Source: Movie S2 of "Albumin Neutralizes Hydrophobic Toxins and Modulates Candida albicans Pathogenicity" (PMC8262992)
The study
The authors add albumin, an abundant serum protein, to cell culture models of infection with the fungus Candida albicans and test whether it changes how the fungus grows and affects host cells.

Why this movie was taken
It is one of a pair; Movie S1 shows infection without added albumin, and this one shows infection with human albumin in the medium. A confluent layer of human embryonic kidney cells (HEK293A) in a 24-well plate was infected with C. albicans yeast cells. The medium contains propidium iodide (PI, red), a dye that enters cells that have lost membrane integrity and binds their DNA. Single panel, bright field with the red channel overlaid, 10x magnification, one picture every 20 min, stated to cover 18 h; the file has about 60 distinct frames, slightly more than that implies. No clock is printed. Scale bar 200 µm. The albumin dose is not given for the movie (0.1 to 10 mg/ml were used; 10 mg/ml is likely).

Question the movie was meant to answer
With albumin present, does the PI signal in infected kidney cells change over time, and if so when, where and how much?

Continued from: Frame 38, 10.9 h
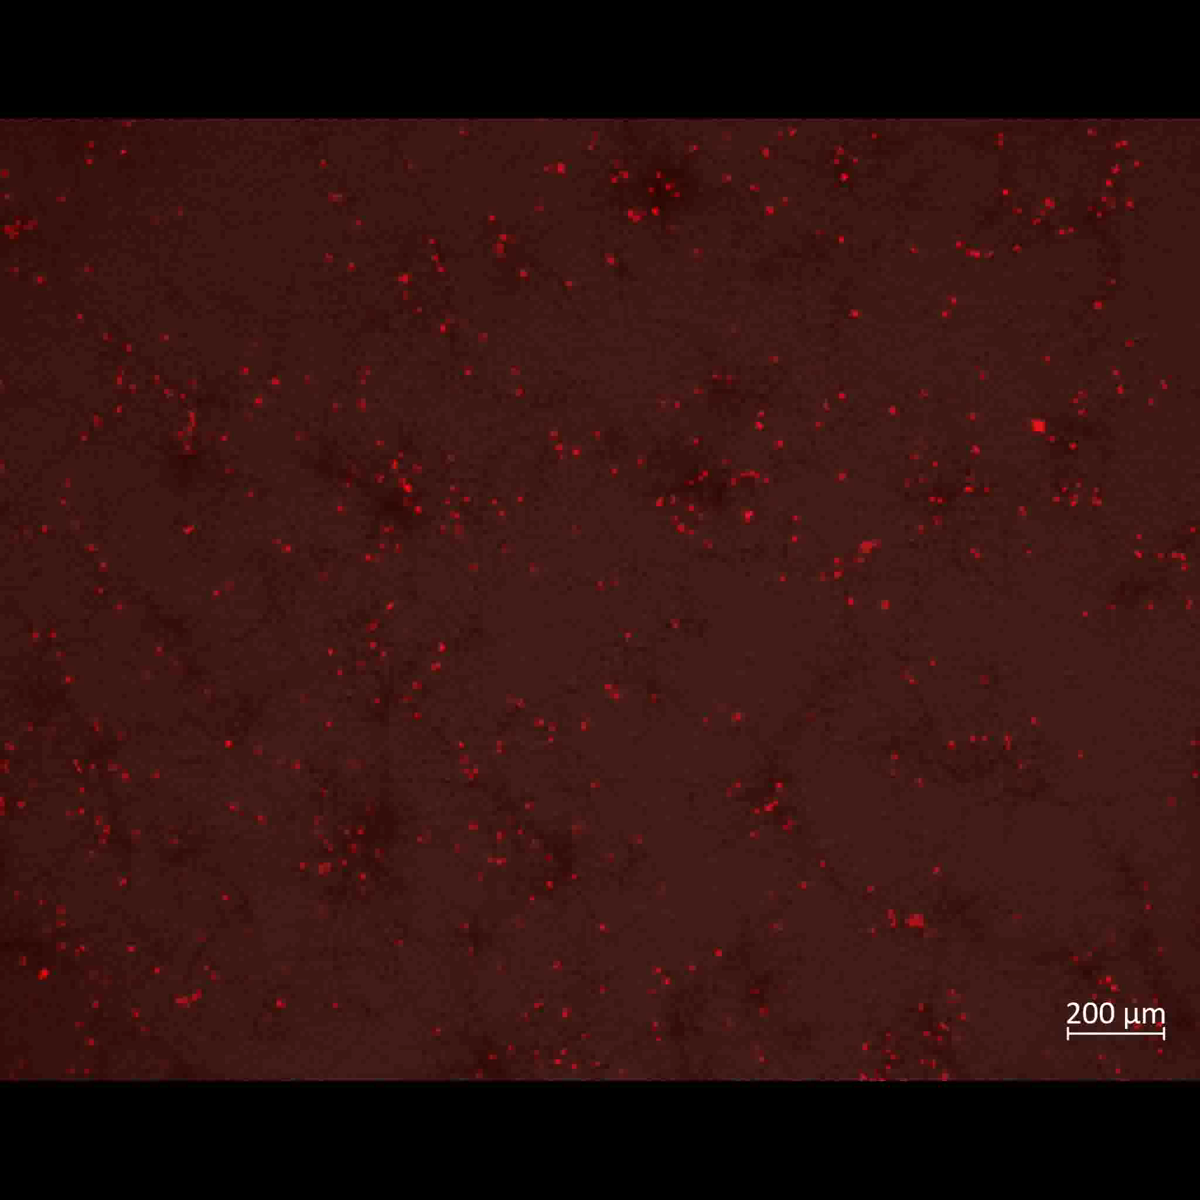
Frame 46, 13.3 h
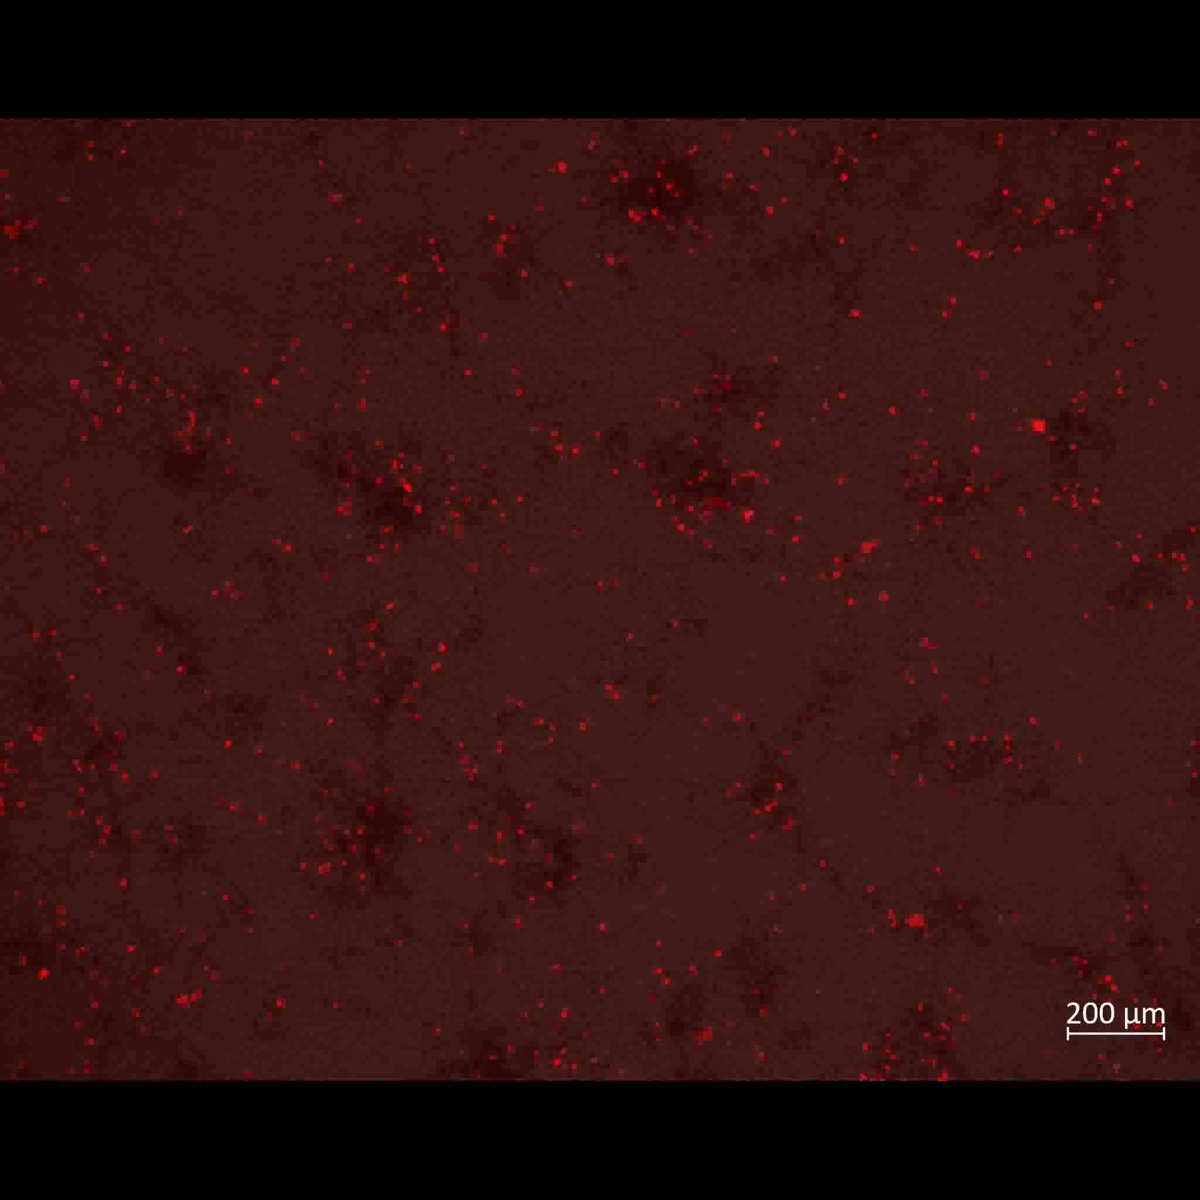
The fungus thickens while fewer additional cells appear to lose membrane integrity. PI-positive points rise from about 480 to roughly 530 over 2.4 h, far slower than the average since 7.4 h, and most of the sheet still excludes dye. Some of this slowing is probably only apparent, because compressed stretches of this movie have hidden faint PI uptake twice already.

The microcolonies darken and fill in, most clearly after about 12.4 h. The central one becomes a nearly continuous mass about 200 µm across, and another grows beside the bright clump. Thin strands between colonies broaden into dark bands, probably as hyphae branch and overlap.

New PI uptake remains enriched around the fungus. One cell beside a strand stains by 12.1 h, and several more stain within or beside large colonies by 13.0-13.3 h. Most older stained cells stay in place.

Many cells have now been among probable hyphae for hours without staining. That fits albumin limiting candidalysin, but also invasion that leaves the host membrane intact or repaired (PMC9246882, PMC8755444). Dense hyphae may hide some PI, and the untreated movie is still needed.

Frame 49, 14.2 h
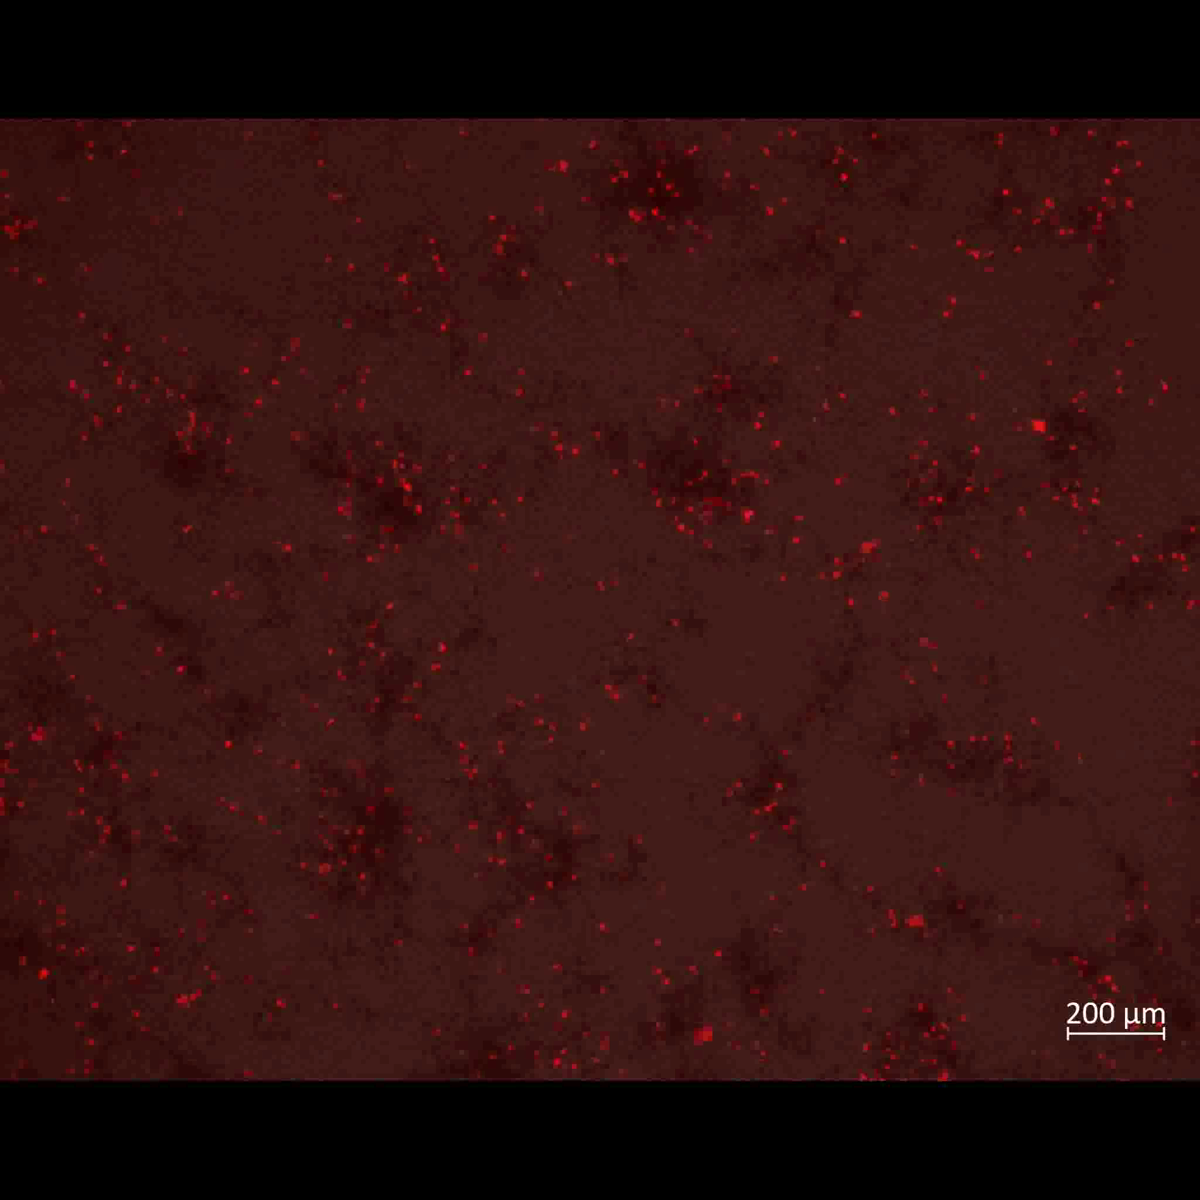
The fungal network keeps thickening while only about 20 further cells visibly lose membrane integrity. Dark, probably hyphal bands broaden gradually throughout the interval: one extends to bridge a colony and a group of PI-positive cells, two faint patches in the central sheet darken, and a large colony fills in around cells that were already stained. This continued growth makes it unlikely that albumin spares the cells simply by stopping the fungus.

PI-positive points number about 550, against about 530 at 13.3 h. This should not be read as a true plateau, because faint new points are poorly preserved by compression between image refreshes. The clearest new uptake is beside a colony near the lower margin, where a dim body, growing since about 13.0 h, brightens and widens to about 40 µm by 13.9 h, probably a clump of cells becoming leaky together. Because it stains strongly, the dye has not run out. Restrained candidalysin would fit slow damage, as would hyphae growing over the cells without invading them.

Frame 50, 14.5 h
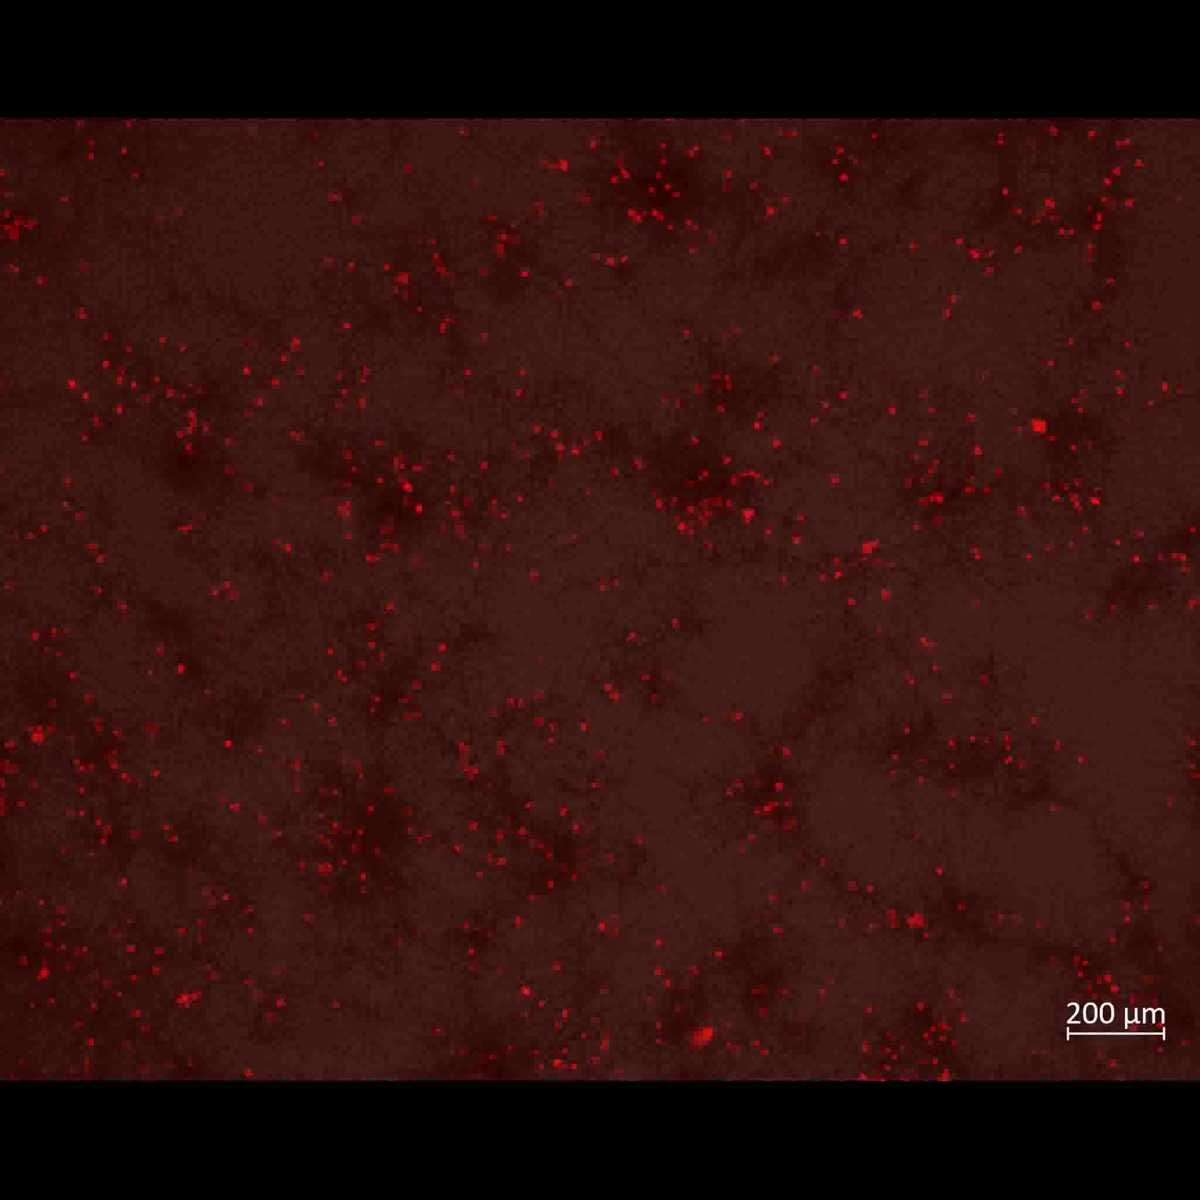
Kidney-cell death and fungal spread have both gone further than the last frames suggested. Fine dark strands, probably hyphae, fringe most colonies and cross areas that looked empty, and the band running from one colony toward a PI-positive group is broader and more continuous. As at 10.9 h, the image is refreshed here, so this shows growth built up over earlier frames rather than 20 minutes of extension. Clearly darkened sheet has grown from about 5% of the field at 10.9 h to nearly 30%.

PI-positive points reach about 640, nearly 90 more than at 14.2 h, most of them faint cells only now resolved. Death therefore never stopped: since 10.9 h it averaged about 45 cells per hour, roughly half the rate of the preceding hours. New uptake is enriched near the densest fungus. One or two cells stain along a strand below a colony, and the clump near the lower margin widens to about 50 µm.

Most cells among the strands still exclude PI. Fungal cover has risen about fivefold while stained cells rose by about a third, so cover and damage are partly uncoupled, although dense fungus may hide some PI. That is consistent with albumin restraining candidalysin but not proof of it.

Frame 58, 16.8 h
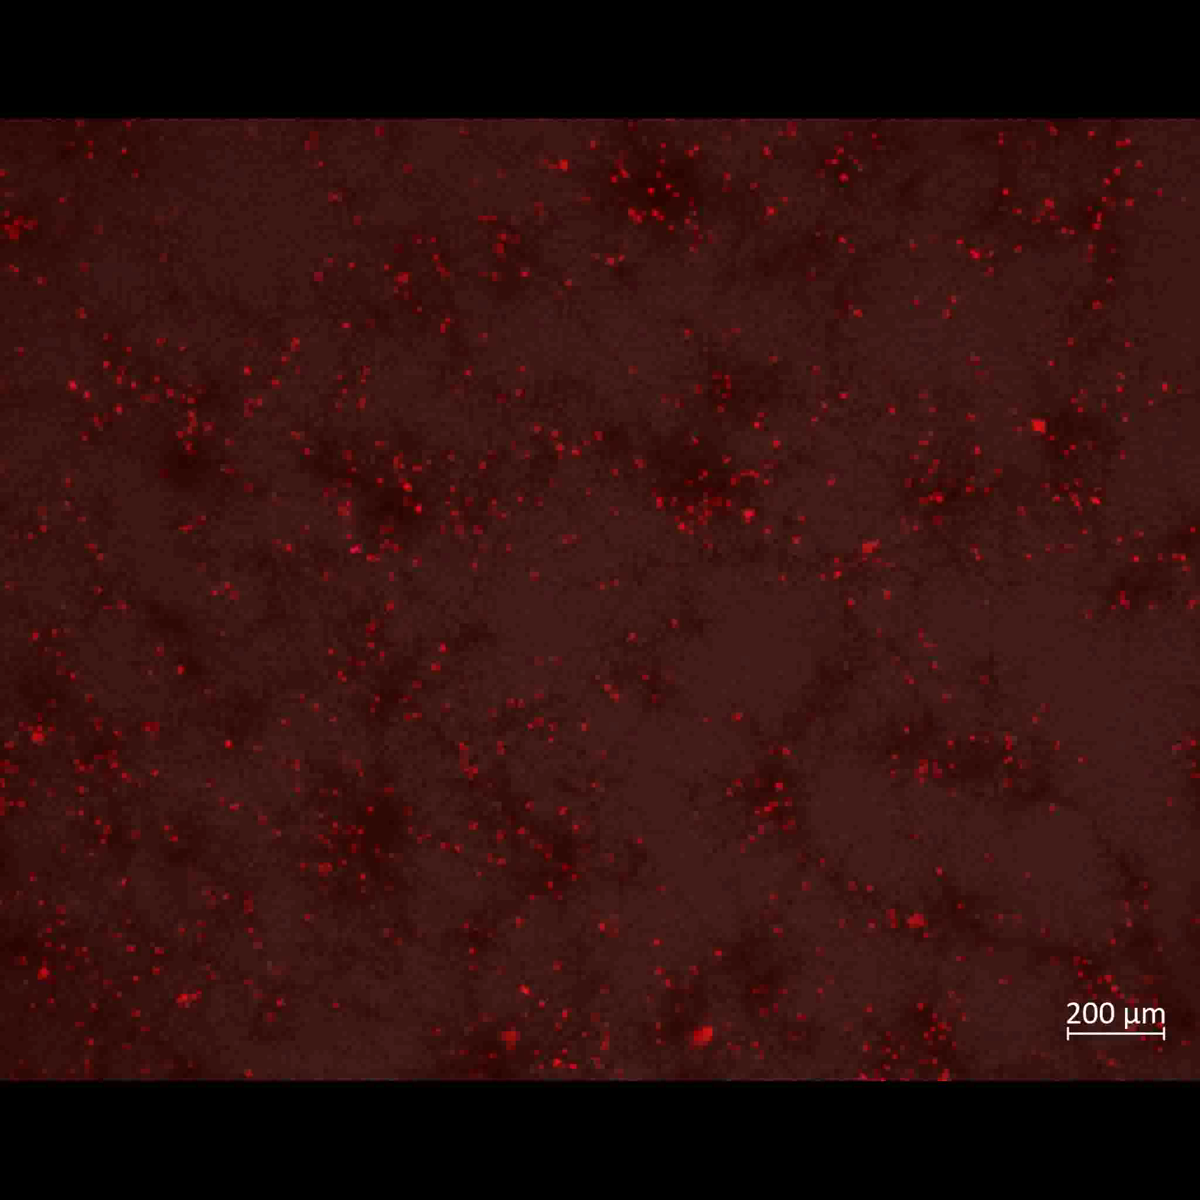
Kidney-cell death continues: PI-positive points rise from about 640 to roughly 715 over 2.3 h, and probably by more, because compression hides faint uptake between image refreshes. The new cells are spread across the sheet, with some preference for the fungus. A small group stains at the edge of one colony from about 15.6 h, a cell in another brightens over the same period, and a body about 40 µm wide, probably a clump of dead cells, is bright near the lower margin by 16.8 h. Nearly all older stained cells keep their signal.

The dark hyphal bands keep exactly the same outlines, but this cannot be taken as arrested growth: the bright-field background is practically frozen by the compression here, and earlier such stretches concealed hours of extension. Whether the fungus still grows is therefore open.

Most cells beside the network still exclude PI after hours of apparent contact. That fits albumin restraining candidalysin, but also limited invasion or membrane repair.

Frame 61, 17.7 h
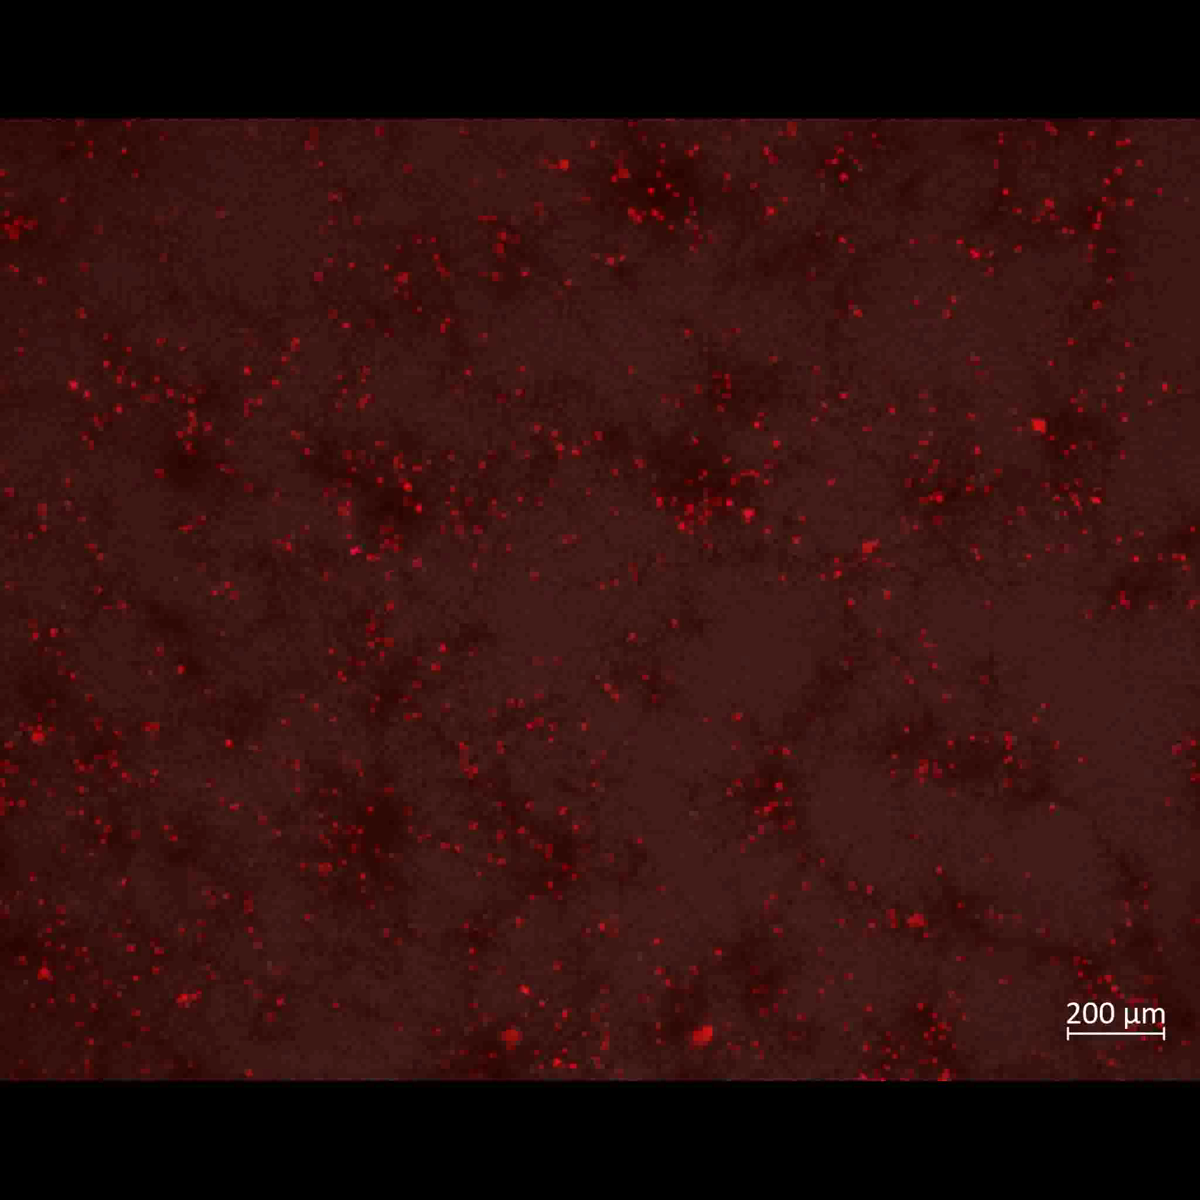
Kidney cells are still losing membrane integrity at a steady rate: PI-positive points rise from roughly 715 to about 755 in under an hour, close to the pace averaged between 10.9 and 14.5 h. The additions are scattered over the whole sheet rather than confined to one place, with some preference for the densest fungus. Near one margin, for example, one cell stains by 17.1 h, another already faint cell brightens by 17.4 h and a faint point appears beside it. Nearly all older stained cells and the bright clumps hold their places, so detachment of dead cells is unlikely to be masking many new deaths.

The fungal network keeps its outlines, but the bright-field background is still frozen by compression, so its growth cannot be judged.

Most cells still exclude PI after many hours among probable hyphae. Albumin binding candidalysin could explain this, but so could limited invasion or repair. This movie shows that damage continues but stays partial with albumin; how much albumin reduced or delayed it depends on the untreated movie.

